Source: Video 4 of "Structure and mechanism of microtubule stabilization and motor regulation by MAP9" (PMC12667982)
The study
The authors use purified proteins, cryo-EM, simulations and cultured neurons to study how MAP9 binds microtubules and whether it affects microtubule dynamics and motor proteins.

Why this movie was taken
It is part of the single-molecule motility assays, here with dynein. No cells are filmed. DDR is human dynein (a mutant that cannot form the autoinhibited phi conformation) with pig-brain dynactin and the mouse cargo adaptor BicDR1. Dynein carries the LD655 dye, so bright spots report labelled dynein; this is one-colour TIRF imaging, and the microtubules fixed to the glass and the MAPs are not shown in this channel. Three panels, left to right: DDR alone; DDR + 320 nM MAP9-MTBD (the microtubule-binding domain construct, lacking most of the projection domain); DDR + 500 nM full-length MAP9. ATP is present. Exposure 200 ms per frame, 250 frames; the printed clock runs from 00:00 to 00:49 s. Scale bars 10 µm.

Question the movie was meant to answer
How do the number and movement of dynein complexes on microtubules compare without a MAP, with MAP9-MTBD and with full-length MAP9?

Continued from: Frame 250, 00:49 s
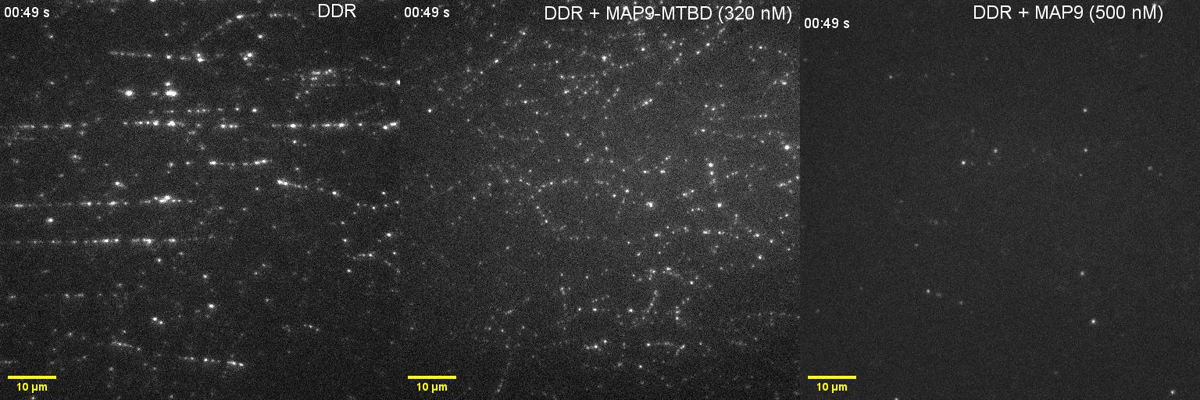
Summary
DDR is an activated dynein complex that binds microtubules and uses ATP to step toward their minus ends. Without a MAP, dynein kept dense rows on many microtubules from 0 to 49 s. Many of these dyneins did not move, while single complexes walked past them, sometimes for 10 to 19 µm, and each track had a consistent direction. Gaps opened by 19 s, refilled by landing and walking by 23–30 s and reopened by 49 s; summed dynein signal fell by about a quarter. With MAP9-MTBD, dynein also decorated and walked along many tracks throughout, while its signal fell by about half, through bleaching, net release or both. Some dynein-marked paths bent, linked up and separated between 11 and 49 s, probably because loose filaments moved through the TIRF field. With full-length MAP9, dynein stayed sparse from the first frame. Most contacts were brief or stationary, but about twenty runs of 2 to 8 µm were spread over the movie, from 4 to 45 s. Dense rows never formed. This pattern fits full-length MAP9 limiting dynein's access to the lattice without abolishing stepping.

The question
Mostly answered for this one example of each condition. For number, about 300 dynein spots per frame were present without a MAP, 330 with MAP9-MTBD and fewer than 40 with full-length MAP9. The microtubule-binding domain alone therefore does not keep dynein off at 320 nM, consistent with a role for the projection domain. The concentrations differ, and neither microtubule density nor MAP coverage is visible; in a companion movie, kinesin-3 KIF1A still forms rows at 560 nM MAP9-MTBD, which makes the lower dose a less likely explanation but does not test dynein. For movement, roughly 100 runs of about 2 µm or more could be followed in each dense chamber (about one in eight may be chance links without a MAP) against about 20 with full-length MAP9. Median speed was near 0.8 µm/s in all three, with a wide spread. Dynein therefore walks less often with full-length MAP9, but those that walk are not clearly slower. Crowding, loose filaments and the small MAP9 sample limit the speed comparison, and rates per microtubule length need a microtubule channel. By contrast, MAP7 and tau had little effect on dynein in earlier work with a different adaptor and lower MAP levels [PMC5902456].

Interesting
First, with full-length MAP9, walking dyneins trace several straight lines, and on the best-used one every run goes the same way. Microtubules are therefore present, so their absence does not explain the sparse binding, although their number is unknown. Successful landings may use gaps in the MAP9 coat, and the slower runs (about 0.2–0.4 µm/s) may reflect crowding by MAP9; both are guesses. Imaging labelled MAP9, microtubules and dynein together would show whether landings and fast stretches fall in gaps.

Second, without a MAP, walkers on the densest row come from both sides and converge on its bright middle stretch. Two microtubules with facing or overlapping minus ends, where dynein collects, would explain this (moderate confidence). In contrast, the crowded cluster on a lower row, bright from about 13 s, lies toward the plus end, so it is more likely stuck or aggregated. Polarity-marked microtubules would test both.

Third, very bright complexes appear abruptly with full-length MAP9, stay put and vanish (15–18 s, and again at 46–48 s). The first kept constant brightness for three seconds and was lost within about one frame, so it was released rather than bleached. They may be multi-dynein assemblies that bind without walking, or aggregates. Confidence is low. Calibrating brightness by single-dye bleaching steps, and colocalising labelled dynactin and BicDR1, would distinguish these.

